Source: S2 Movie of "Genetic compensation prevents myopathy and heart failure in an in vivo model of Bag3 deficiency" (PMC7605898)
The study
The authors made a zebrafish line with a 19-nucleotide CRISPR/Cas9 deletion in bag3, a co-chaperone gene linked to human heart and skeletal muscle disease. They compare this line with embryos in which bag3 is knocked down by a morpholino (an antisense oligonucleotide), testing heart and muscle structure and function.

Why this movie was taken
It is part of a test of whether the morpholino acts specifically through bag3, in which the same morpholino is injected into embryos of different bag3 genotypes. Here the embryos are bag3+/+ and bag3+/-, injected at the one-cell stage with MO-bag3 (against a bag3 splice site). Which embryo has which genotype is not marked. Single brightfield view of several embryos in one field, with no fluorescent marker; a needle is used to touch them. The assay was done at 72 hours post fertilization. In the paper's scoring, an immediate, straightforward flight is "adequate"; no movement or a delayed or incomplete response is "inadequate". The methods give 10-30 s per movie; exact frame interval and scale are not stated.

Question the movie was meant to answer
How does each embryo respond when touched by the needle?

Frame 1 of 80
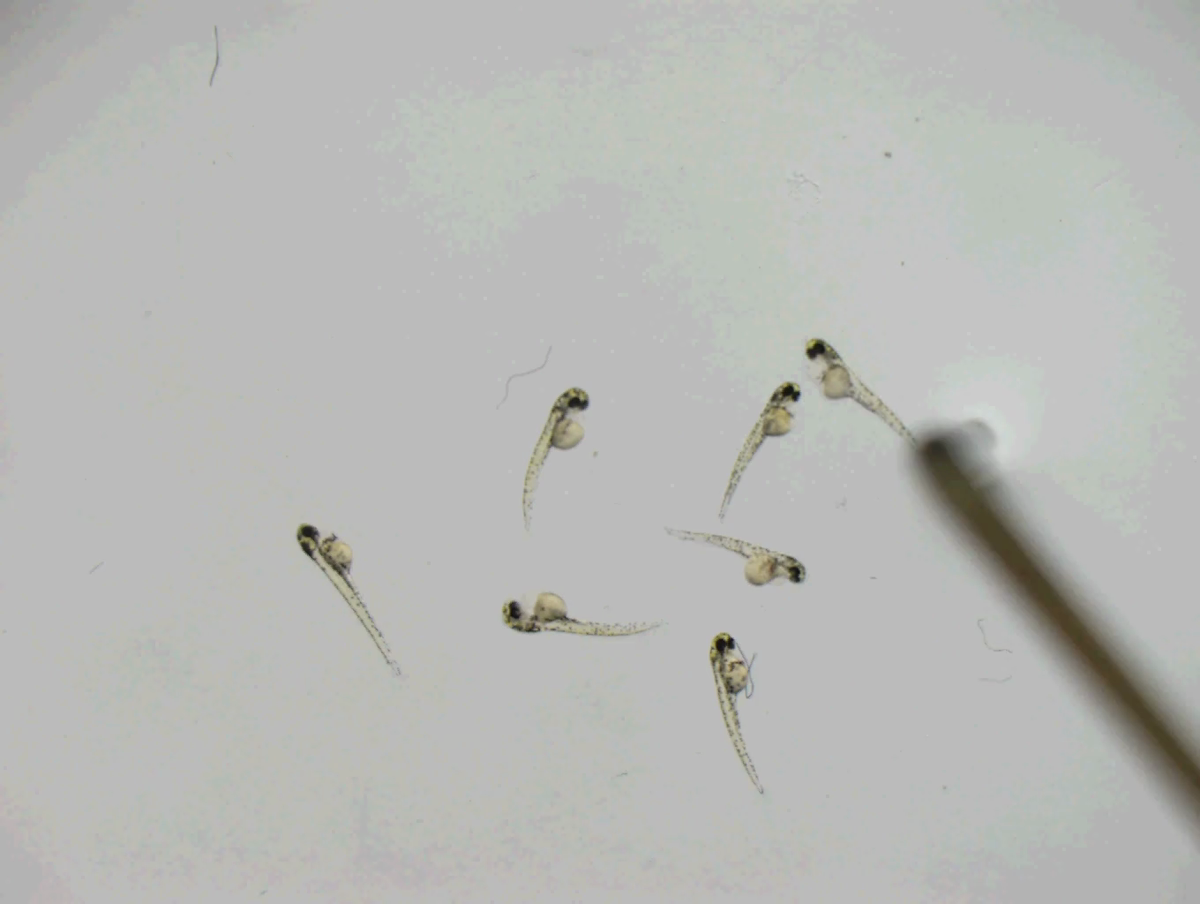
Seven zebrafish embryos lie at rest, and the assay asks whether a touch can drive their trunk muscle into an escape. At this age, skin contact normally excites sensory neurons (Rohon-Beard cells in trunk and tail, trigeminal neurons in the head). They recruit hindbrain reticulospinal cells, including the Mauthner cells, and spinal motor neurons, so that the fast muscle of the segmented myotomes bends the body and then beats the tail in alternating waves. Bag3, known from other work as a partner of Hsp70 chaperones that helps clear damaged proteins from contracting muscle, acts at the last step: its loss would be expected to weaken force rather than block sensation, though touch alone cannot separate the two. All embryos carry at least one working bag3 allele, so the morpholino has transcript to target.

Body form is broadly complete, with pigmented eyes, melanophores along trunk and tail, and sizeable yolk; several trunks curve gently. Some embryos show a clear space between head and yolk, possibly a swollen pericardium, but the heart is not resolved. The needle is at or near one embryo's tail tip, and contact is uncertain. That embryo is not sharply bent, but one frame cannot reveal a response, and stillness before touch is normal at this stage.

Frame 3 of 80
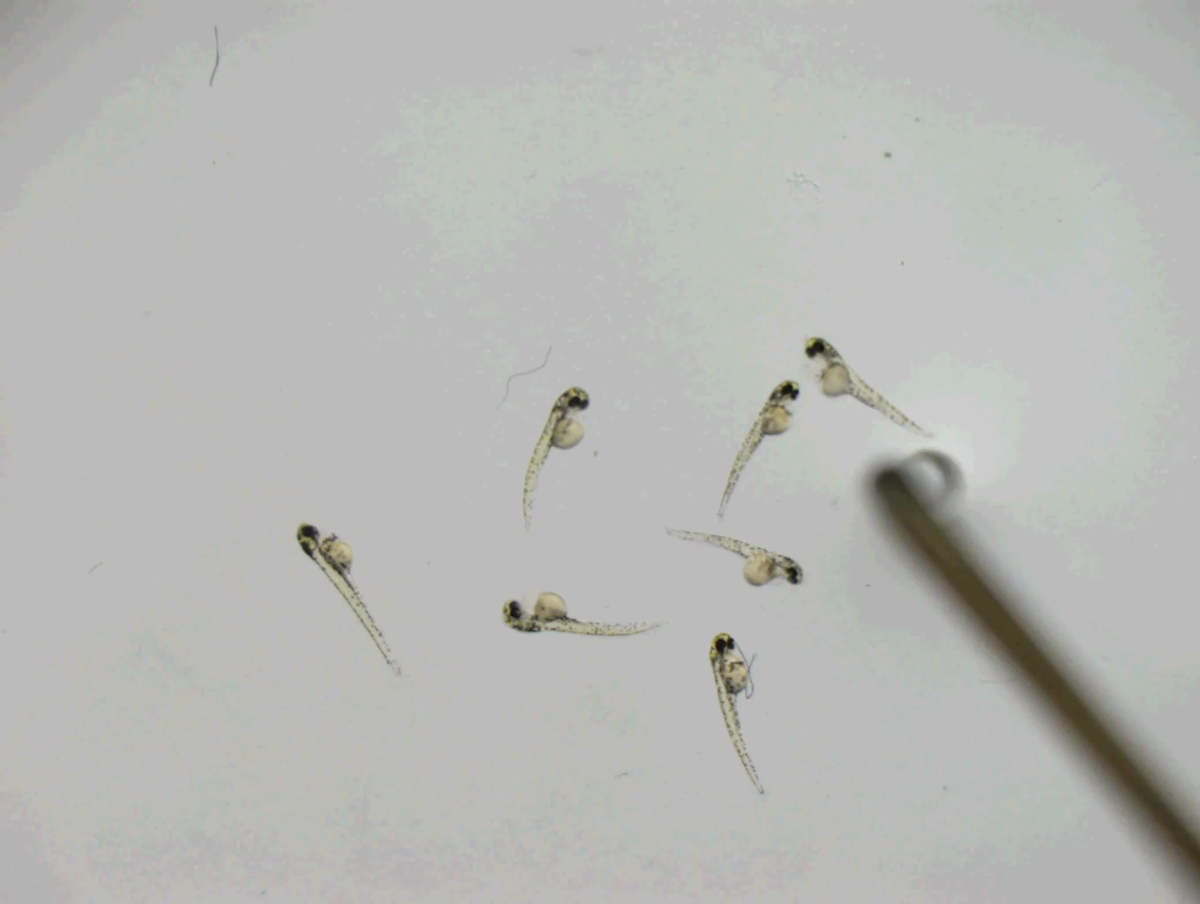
None of the seven embryos has fled: each keeps its position, heading and gentle trunk curve, so no myotome activity strong enough to displace a body is visible. The embryo whose tail lay under the needle is the informative one. Its whole tail is now exposed as the needle draws away, straight and almost where it was, with no lasting bend and no swim.

If 80 frames span roughly 10–30 s, frames are a few tenths of a second apart. In healthy larvae, a C-bend lasts only tens of milliseconds and could fall between frames, but the swim that follows would leave the body somewhere else. A completed escape is therefore unlikely here.

This is not yet a failed response, because the needle tip is blurred, probably above the embryos, and may have overlapped the tail without touching skin. The sensory neurons may simply not have been stimulated, so stillness so far says nothing about Bag3 or muscle strength.

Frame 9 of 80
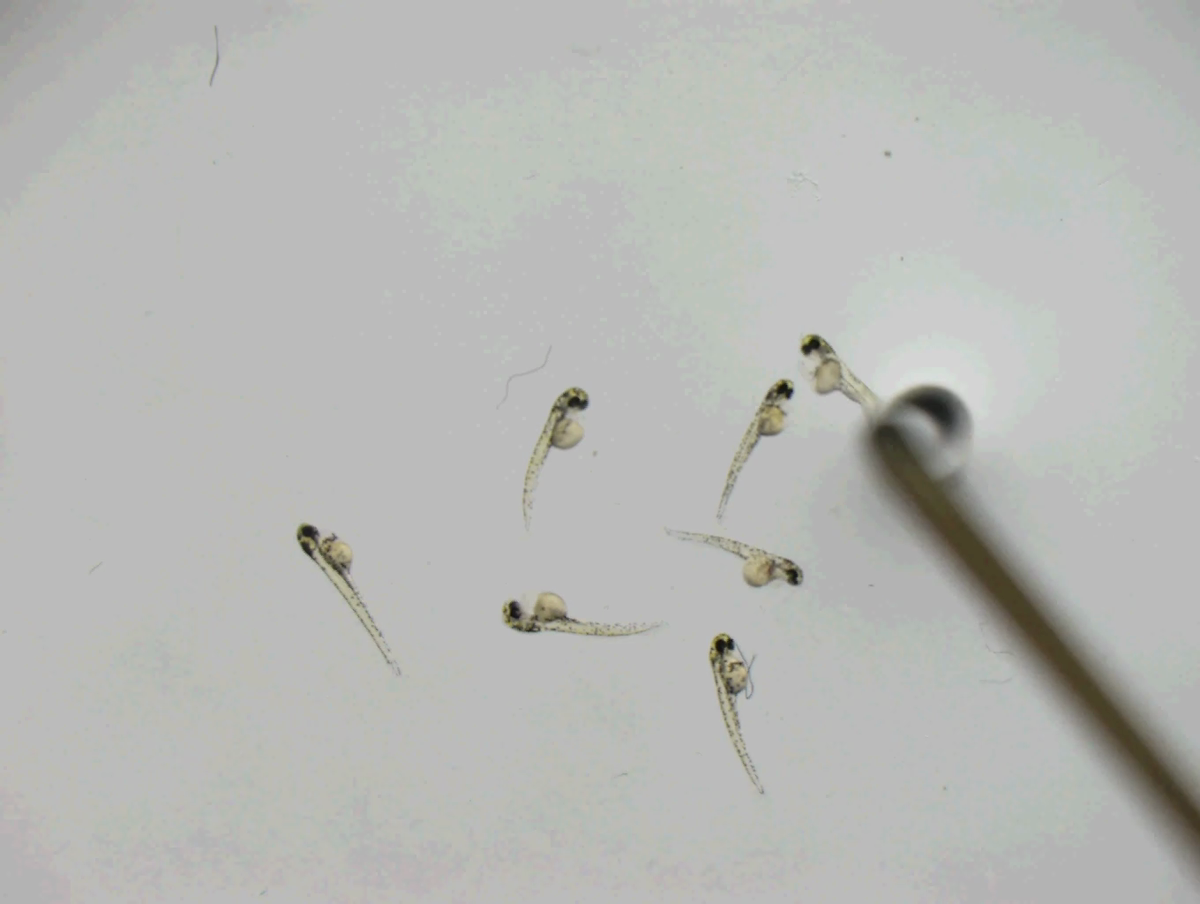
The embryo being probed still produces no escape: over about six frames, probably a second or so, its trunk muscle drives neither a strong body bend nor a swim. The needle has returned and now overlaps its rear trunk and tail, so contact is more plausible than before, but the hidden tail means a local twitch could be missed.

Its head and yolk move only slightly away from the needle, and the visible trunk takes a slightly steeper angle. A push on the tail or displaced water would explain this without muscle contraction. The nearest neighbour's head and yolk also shift a little, and the tail looked stretched and curved as the needle approached, which fits refraction at the dimpled water surface.

The other embryos stay put. If skin was touched, the response is at least delayed; whether sensory drive, motor output or bag3-dependent muscle is limiting cannot yet be told.

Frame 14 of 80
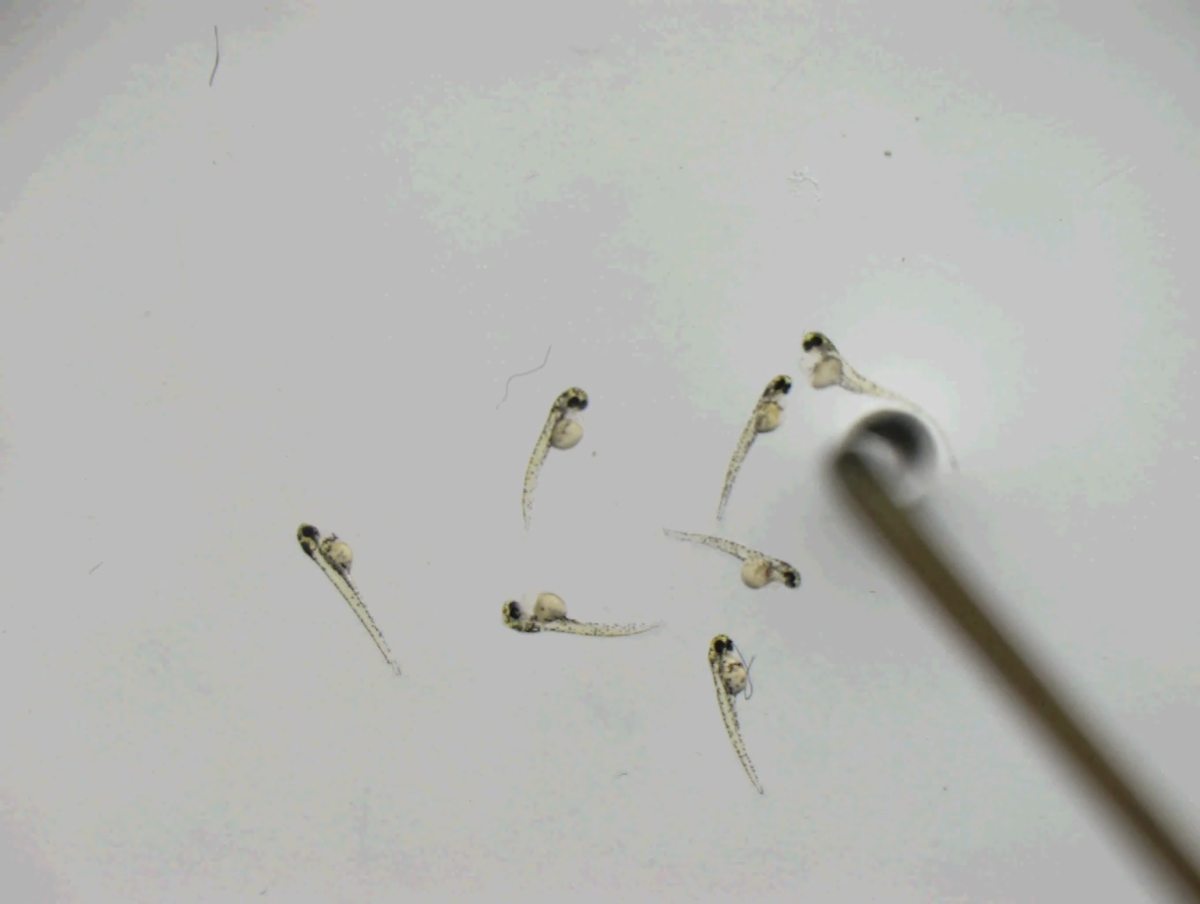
The probed embryo still mounts no escape, although the needle stays over its rear trunk and tail for several more frames, probably around a second or so. Its head and yolk hold almost the same place and heading, so its myotomes have not produced the alternating tail beats that would carry it away. When the needle shifts off the body, the tail reappears as a faint arc around the tip. This could pass for a muscle-driven bend, but it follows the rim of the dimpled water surface, so refraction is the likelier cause, perhaps with some passive displacement.

If the skin was touched, this embryo is heading toward an inadequate response. That would fit weak bag3-depleted muscle, but missed contact or failed sensory or motor drive would look the same. The other six embryos remain in place, the nearest neighbour shifting only slightly, within what water or surface disturbance could cause; they appear not to have been probed yet.

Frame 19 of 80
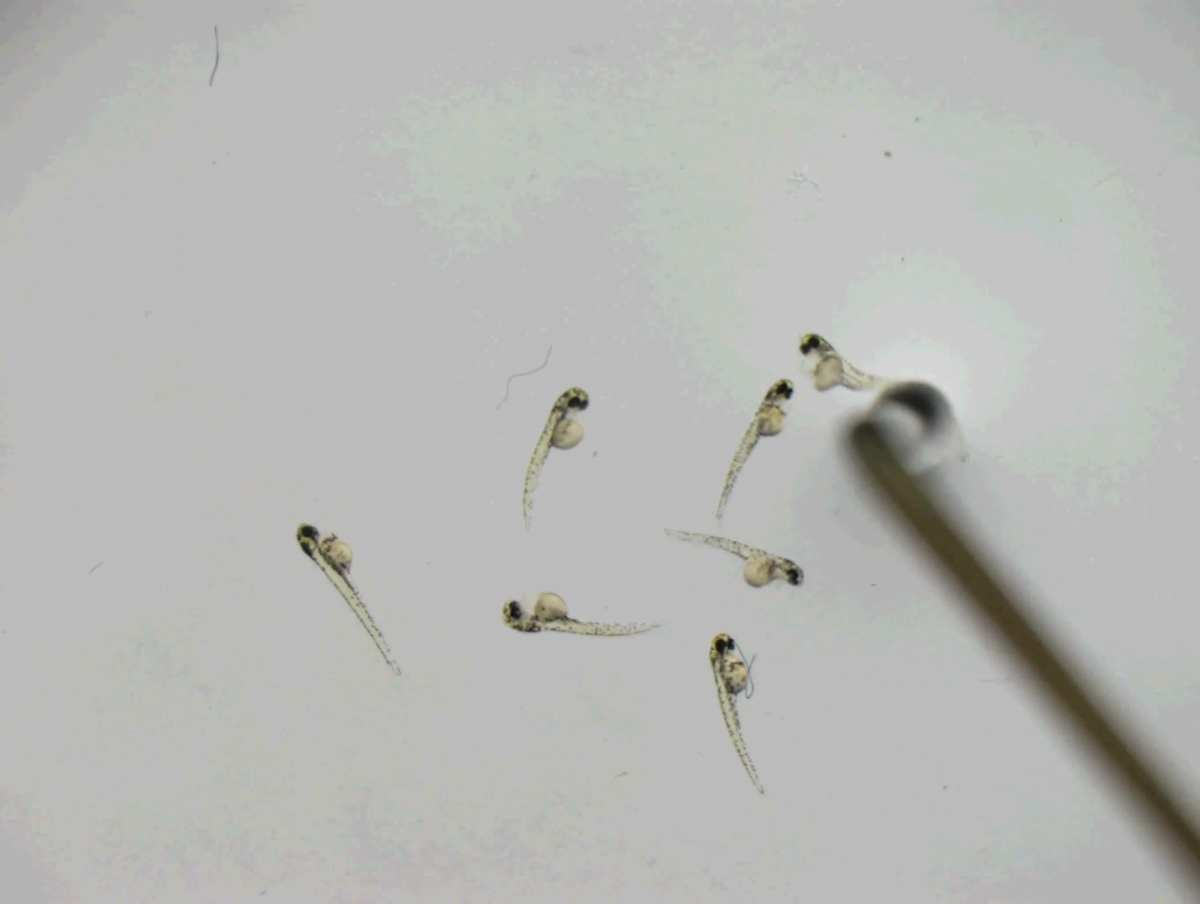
The probed embryo still does not escape, even though the needle moves back and forth beside its tail and ends over the rear trunk again. Its head and yolk stay within a small fraction of a body length of where they were, keeping the same heading, so its myotomes have produced no sustained tail beating. The tail's apparent arc opens and closes with the needle and its surface dimple, with no rhythm of its own. This supports the earlier reading of refraction or passive displacement over muscle contraction.

Each approach is another chance to excite Rohon-Beard neurons, so continued stillness makes an inadequate response more likely, provided skin is actually touched. Habituation is a poor explanation because no initial escape was seen. Weak bag3-depleted muscle remains possible, but brief twitches could be missed and failed neural drive is not excluded. The two nearest embryos shift by only a few hundredths of a body length, without bending and partly back toward their starting places, so refraction explains this better than a response or a current that carries them; the rest stay still.

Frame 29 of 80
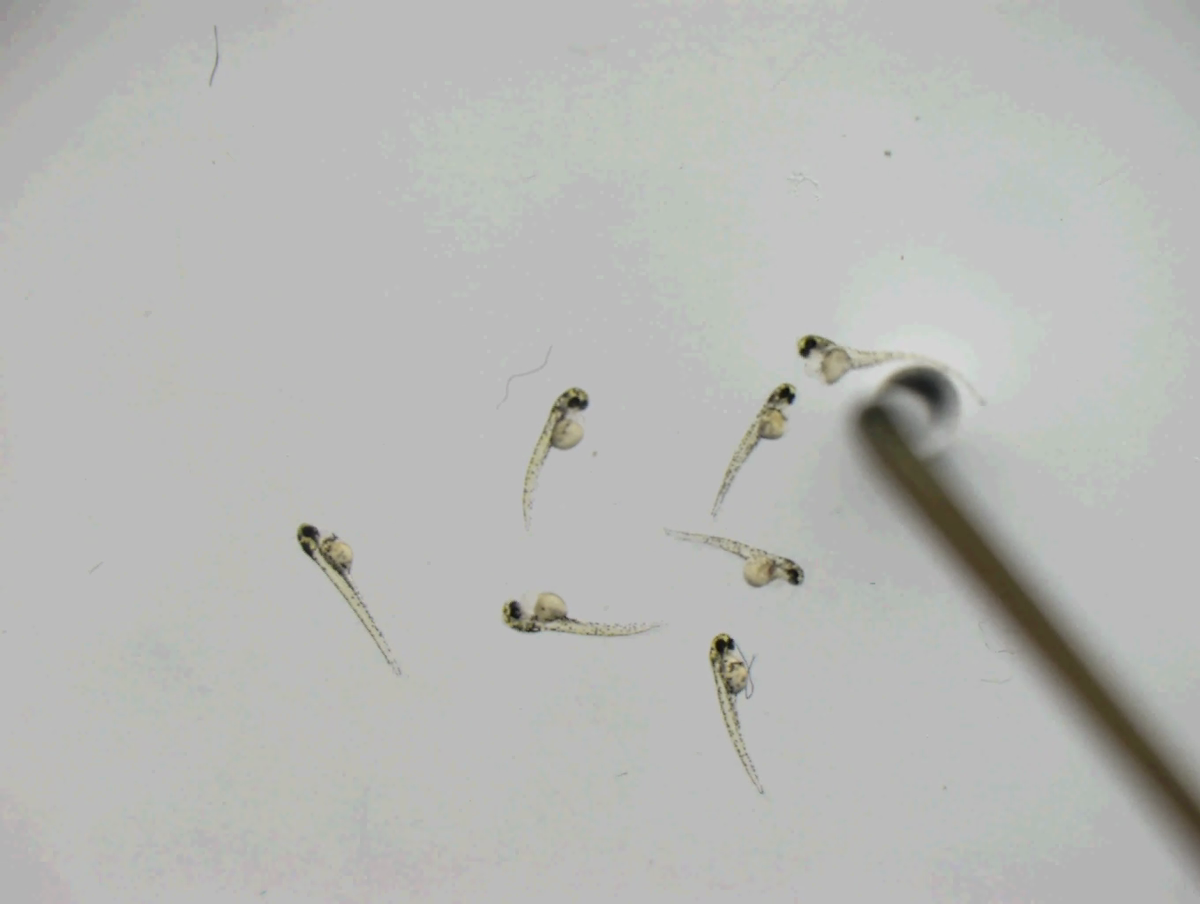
The probed embryo yields to the needle instead of escaping from it. Over these ten frames, probably one to a few seconds, its trunk swings around an almost stationary head: the trunk stays angled while the needle sits back, then turns away as the needle advances again, leaving the tail curved around the tip. The turn is gradual and tracks the needle, with no alternating tail beats or forward travel. That fits a body pushed by the needle or displaced water, with surface refraction exaggerating both the turn and the tail's curve; slow, weak contraction cannot be excluded.

If part of the pivot is real, mechanical force is probably reaching this embryo, although skin contact is still not directly visible. Its response now looks inadequate by the assay's criteria. Feeble bag3-depleted myotomes could explain this, but so could failed sensory or motor drive. The nearest neighbour shifts by only a few hundredths of a body length and tilts slightly without bending, probably an optical effect of the nearby dimple, and the other five remain still, apparently unprobed.

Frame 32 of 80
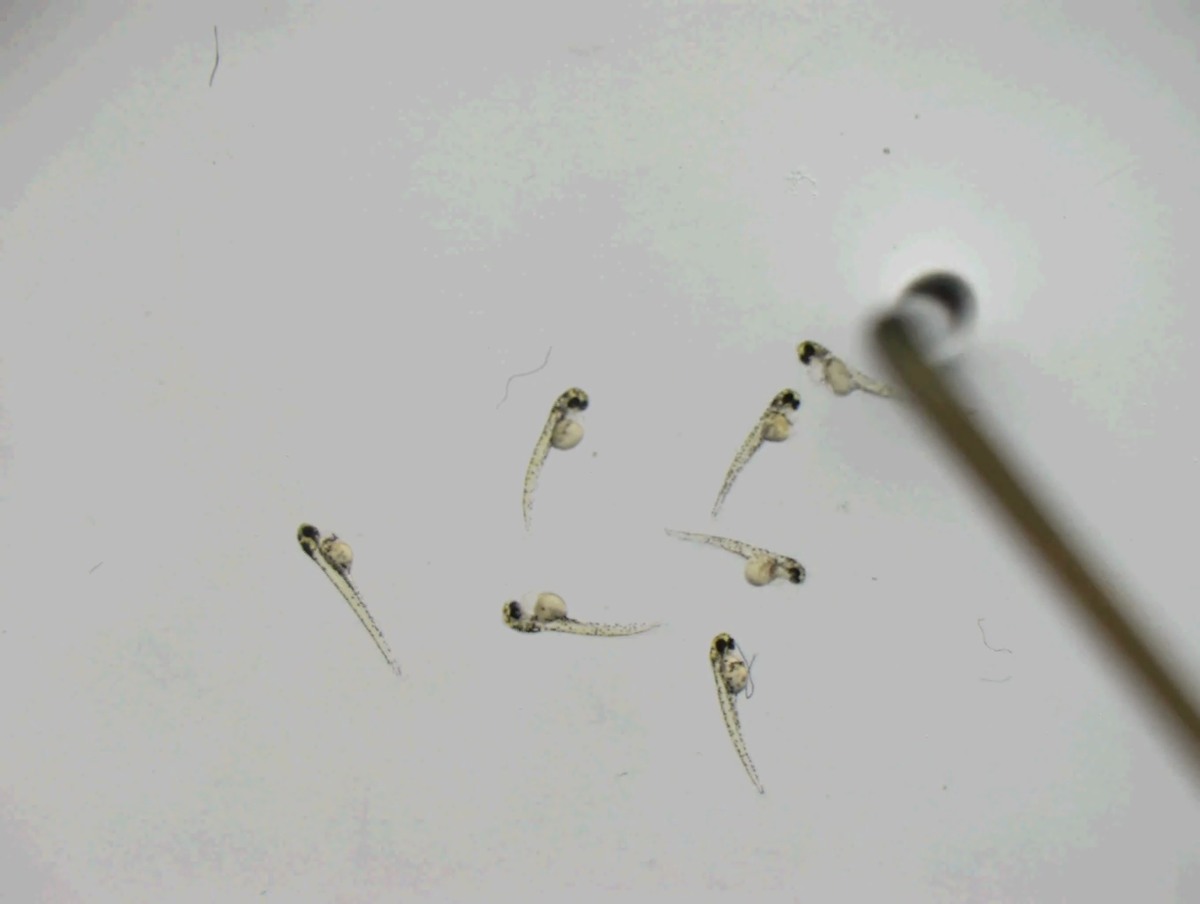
The probed embryo still does not flee, and its trunk now lies on the opposite side of the needle. For two frames the trunk and tail hold the same arc around the tip. Then the needle crosses over the body and, within a single frame interval, the visible trunk angles the other way, by roughly 25 degrees, while the head hardly moves and the yolk shifts slightly.

A C-bend could be this fast, but the reversal coincides with the needle's crossing and no swim or forward travel follows. The dimple pushes the body's image away from the tip, so the apparent bend should flip when the tip changes sides. Refraction, with some passive displacement by water or needle, is therefore likelier than myotome contraction, though most of the tail is hidden and a twitch could be missed. The needle passed across the body without dragging it along, so the tip may lie above the skin at this moment.

The inadequate reading still depends on sensory neurons having been stimulated, so muscle weakness cannot be inferred. The other six embryos stay essentially still.

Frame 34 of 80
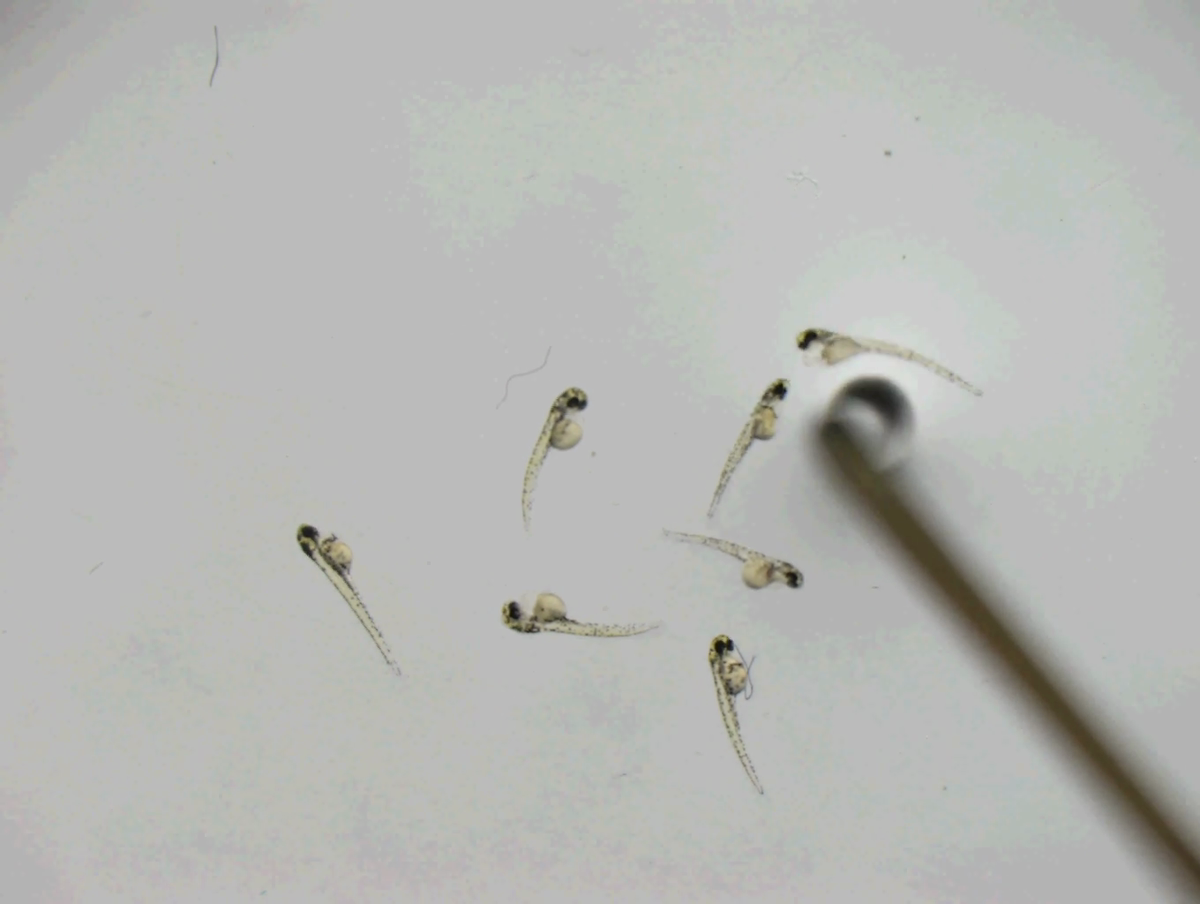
The probed embryo ends this bout of probing without fleeing: its head is almost where it was, and its trunk and tail, now fully in view, show no swim. In frame 33, with the tip beyond the body on the far side, the visible trunk slopes beneath the needle at a shallower angle than before probing, by roughly 10-15 degrees. The dimple there should push the image the other way, so a modest part of the earlier pivot was real, probably passive. One frame later, with the needle back on the other side, the body arcs around the tip. The yolk also looks flattened on the side facing the needle, and the neighbour's body looks narrowed and shifted away from the tip on its opposite side. Yolk has no myotomes to contract, so these matched changes point mainly to refraction by the dimpled water surface, which also accounts for most of the earlier trunk reversal.

With no flight visible, this embryo would probably score inadequate if its skin was touched, though neural and muscle failure remain indistinguishable. The needle may now be moving to the neighbour, whose small shift is not a response. The others remain essentially still.

